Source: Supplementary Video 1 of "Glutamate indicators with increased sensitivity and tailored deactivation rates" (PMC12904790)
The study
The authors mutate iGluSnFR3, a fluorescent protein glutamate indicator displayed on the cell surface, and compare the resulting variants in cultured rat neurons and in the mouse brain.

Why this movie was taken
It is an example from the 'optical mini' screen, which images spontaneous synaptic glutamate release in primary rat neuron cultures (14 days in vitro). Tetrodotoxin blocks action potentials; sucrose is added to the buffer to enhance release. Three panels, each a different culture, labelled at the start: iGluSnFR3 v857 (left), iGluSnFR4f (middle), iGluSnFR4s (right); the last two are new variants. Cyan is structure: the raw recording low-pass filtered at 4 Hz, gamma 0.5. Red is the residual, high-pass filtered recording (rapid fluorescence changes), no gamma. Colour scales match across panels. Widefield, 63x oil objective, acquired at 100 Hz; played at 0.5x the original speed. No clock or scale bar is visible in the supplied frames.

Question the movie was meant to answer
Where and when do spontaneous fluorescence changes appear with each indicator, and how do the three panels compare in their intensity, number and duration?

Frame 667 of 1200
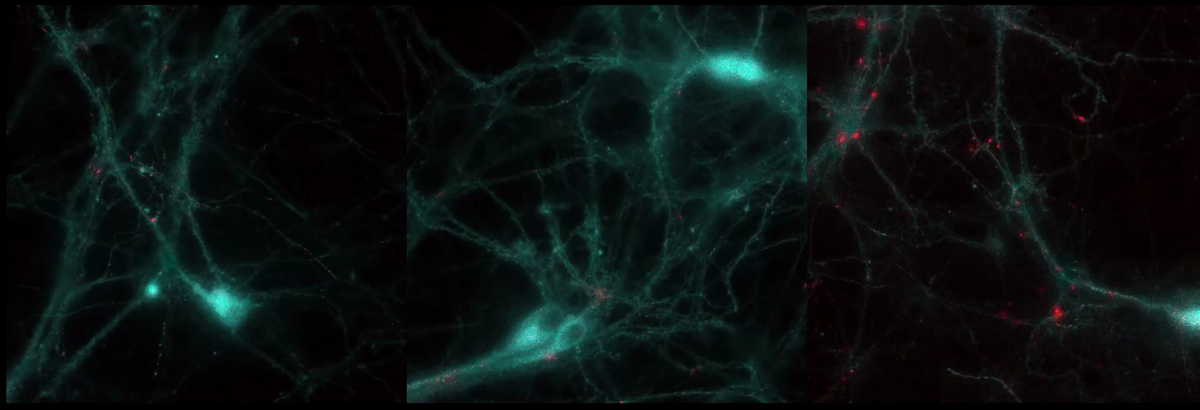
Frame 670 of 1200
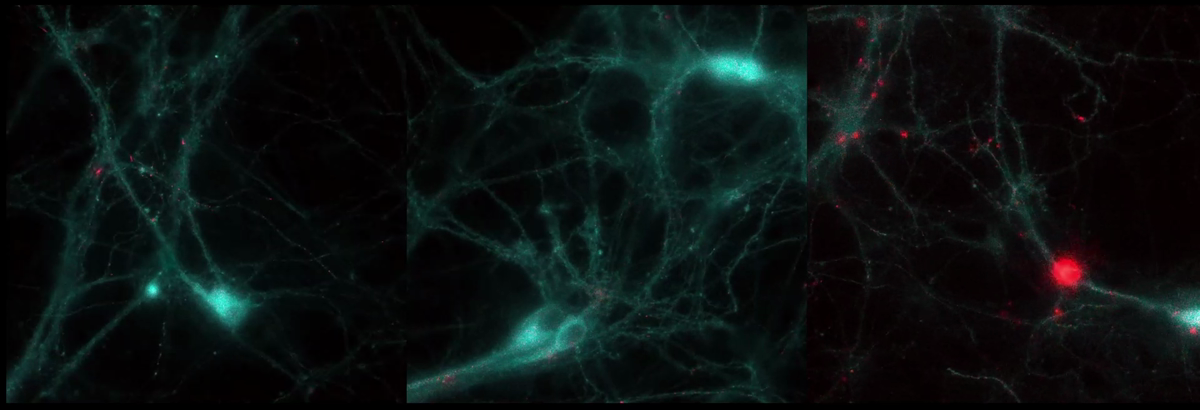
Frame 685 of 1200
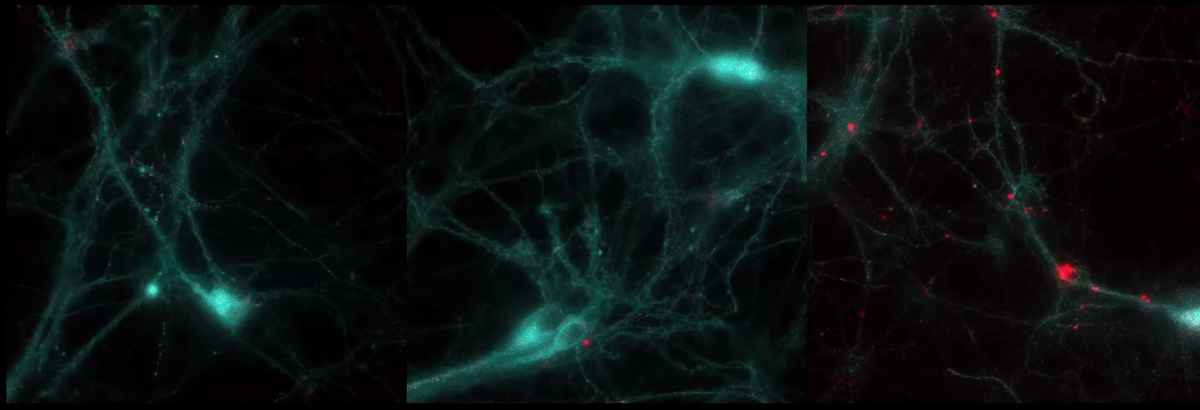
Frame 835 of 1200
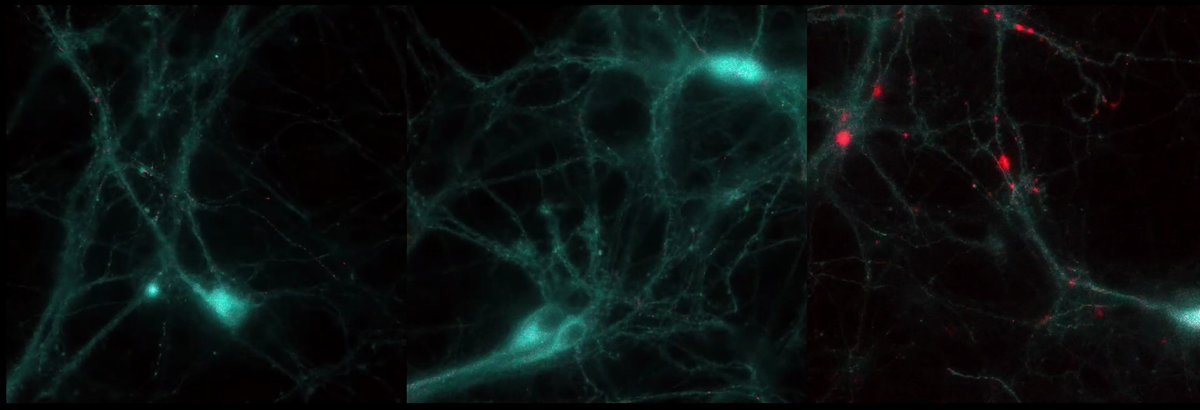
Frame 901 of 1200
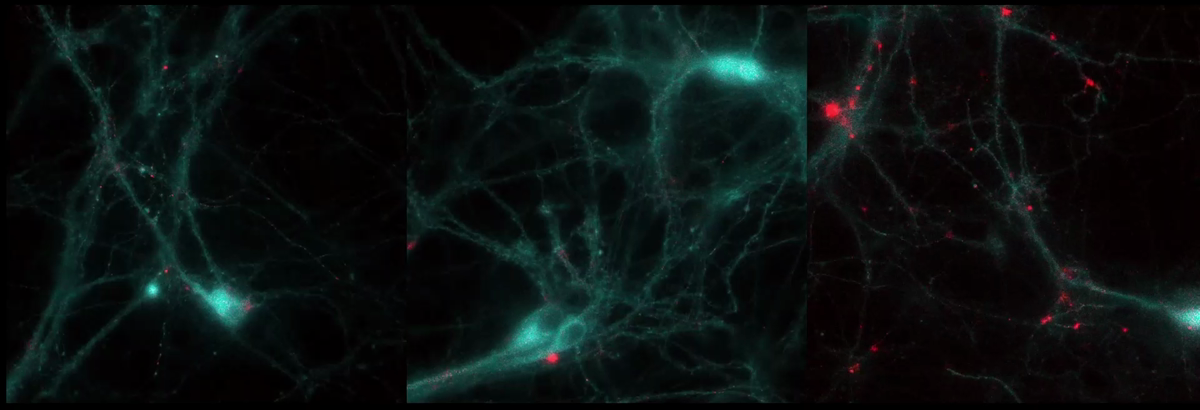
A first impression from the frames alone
A short, bright rod appears to travel steadily along one neurite, looking more like a transported carrier than a release event. The close-ups show a thin dash farther along the same neurite in nearly every sample from 616 to 976 (616, 650, 667, 670, 685, 719, 753, 821, 835, 856, 890, 922, 958, 976). It turns to follow the bends and moves roughly a fifth of the close-up width. A similar dash still farther along at 1120-1198 may be the same object, moving more slowly. A glutamate flash appears and fades in place within a few frames in this culture, so it should not persist for hundreds of frames while advancing in small steps. A membrane carrier or tubular organelle loaded with indicator and driven by motors on microtubules would do this, and a high-pass filter would show it because it brightens each pixel as it arrives. The notes treated faint persistent iGluSnFR3 points as noise or repeated release; this offers a third source, which could also inflate event counts. Identity between sparse samples is inferred.

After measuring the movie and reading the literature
Glowing cargo packets travel along neurites between flashes
In the left culture a small bright rod slides along a nerve fibre as transported cargo would, instead of flashing in place like glutamate release, and at least a few similar moving objects appear in each of the three cultures.

The movie compares how three glutamate indicators report spontaneous release. The reader saw a rod that seemed to travel along a neurite in the iGluSnFR3 culture and proposed a transported carrier.

What could not be tested comes first. There is no cargo marker, microtubule drug or surface quench, so the nature of the object and its motor are inferred.

The motion itself is real. The kymograph shows a sloping band. The rod covers about 100 pixels at 0.10 pixel per frame, r=0.996, following the bends. Fixed places on its path stay lit for a median of 42 frames, whereas flashes rise within one two-frame step. The reader's own refutation test therefore favours a moving object. Against this, the rod dims three times, pauses, and is very weak in the structure channel over 46-90 pixels, so one identity throughout is inferred. A second rod at lower right has none of these gaps up to frame 559: 64 pixels, r=0.999, no step above 1.1 pixels.

Other moving objects exist, but fewer than a first count suggested. The structure channel gave 45, 35 and 17 segments longer than 6 pixels. A harder null, shifting small blocks in time, returned up to 13, 17 and 9, so short tracks are unreliable. Above 12 pixels there are 11, 16 and 6, against at most 1, 0 and 0 in null runs. Kymographs in the other two cultures show clear sloping tracks. Drift is at most 0.05 pixel. This is one field per indicator; no difference between indicators can be claimed.

The best explanation is ordinary transport of membrane carriers containing indicator. Speed is about 2 um/s if the movie spans 30 s and 5 um/s if it spans 12 s; clock and scale are not printed. Axonal carriers elsewhere average 1-1.4 um/s, both ways, sometimes as tubules.

Two parts of the reader's account weaken. Red-green timing does not support the idea that arrival at each pixel passes the high-pass filter. Inflated counts were not supported: the largest peak at top skewness sites coincided with a detected mover in 17 of 275, 1 of 300 and 0 of 300, and only 1 of these 18 had three or more peaks. These are lower bounds, and the authors' factorization was not rerun.

I found no mention in the paper's text, Fig. 2 or supplements; the Reporting Summary was unsearchable. Nearest opened work is tagged BACE1 transport. What remains new is only that such carriers are visible beside optical minis: a modest methodological footnote.

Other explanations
(1) Separate release sites lighting in sequence, about 2%: against it, slow rise at 21 of 22 fixed sites and a jump-free lower-right track; flashes are vertical streaks in the same kymographs. For it, the named rod has dim gaps and is weak in green. (2) Drift, focus or compression, about 1%: drift is 0.05 px or less; long tracks vanish in the block null. It does explain part of the short-track count. (3) Travelling extracellular glutamate, about 1%: it would spread, not stay a 5-px rod that pauses and continues. (4) Surface cluster, membrane swelling or autofluorescent organelle, about 6%: not excluded without a surface quench. (5) The reader's reason for red visibility (brightening as it arrives passes a high-pass filter) is unresolved: a 42-frame passage is slow for a 4-Hz cutoff, most tested tracks show in both channels, the named rod mainly in red; the red-green lag was 0, -1, -2 and -3 two-frame steps on 4 tracks, i.e. green not later than red, which speaks against it.

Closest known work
Nearest: PMC5132087 (opened): tagged BACE1 moves both ways in living axons, vesicular with tubular forms, 1.3-1.4 um/s. Same motion; different protein and neurons, and transport was the aim. PMC2915926 (opened): YFP-Kv1.2, a surface protein, moves both ways as round puncta in axons, slower. PMC9894587 (opened): post-Golgi vesicles with synaptic vesicle proteins in axons, about 1 um/s. PMC10250197 (opened in passages): the iGluSnFR3 paper; membrane anchors differ in surface trafficking; no moving carriers in passages read. PMC9917459 (opened): probable intracellular signal of a targeted iGluSnFR; no moving tracks in passages read. PMC9129874 (opened): iGluSnFR surface diffusion by FRAP. What is left as new: only that iGluSnFR-bearing moving objects are visible in optical-mini recordings, alongside release flashes. Ten searches found no paper showing this; the search covers titles and abstracts only.

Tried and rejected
A red-threshold mover count: flashes merge into false movers, especially in 4s. Frame shuffling as the null: too easy; replaced by the block-time-shift null, which cut the usable claim from 97 segments over 6 px to 33 over 12 px. Using flash decay as a clock: 4s decay of about 5 frames suggests 25 ms/frame, but filtering shortens decays and v857 and 4f look alike. Red-green lag as proof of high-pass origin: came out against or inconclusive. Comparing carrier numbers between indicators: one field each, so not attempted. A straight-line kymograph of one v857 segment showed several unrelated short tracks instead of one long one, because the line cut across a curved path.

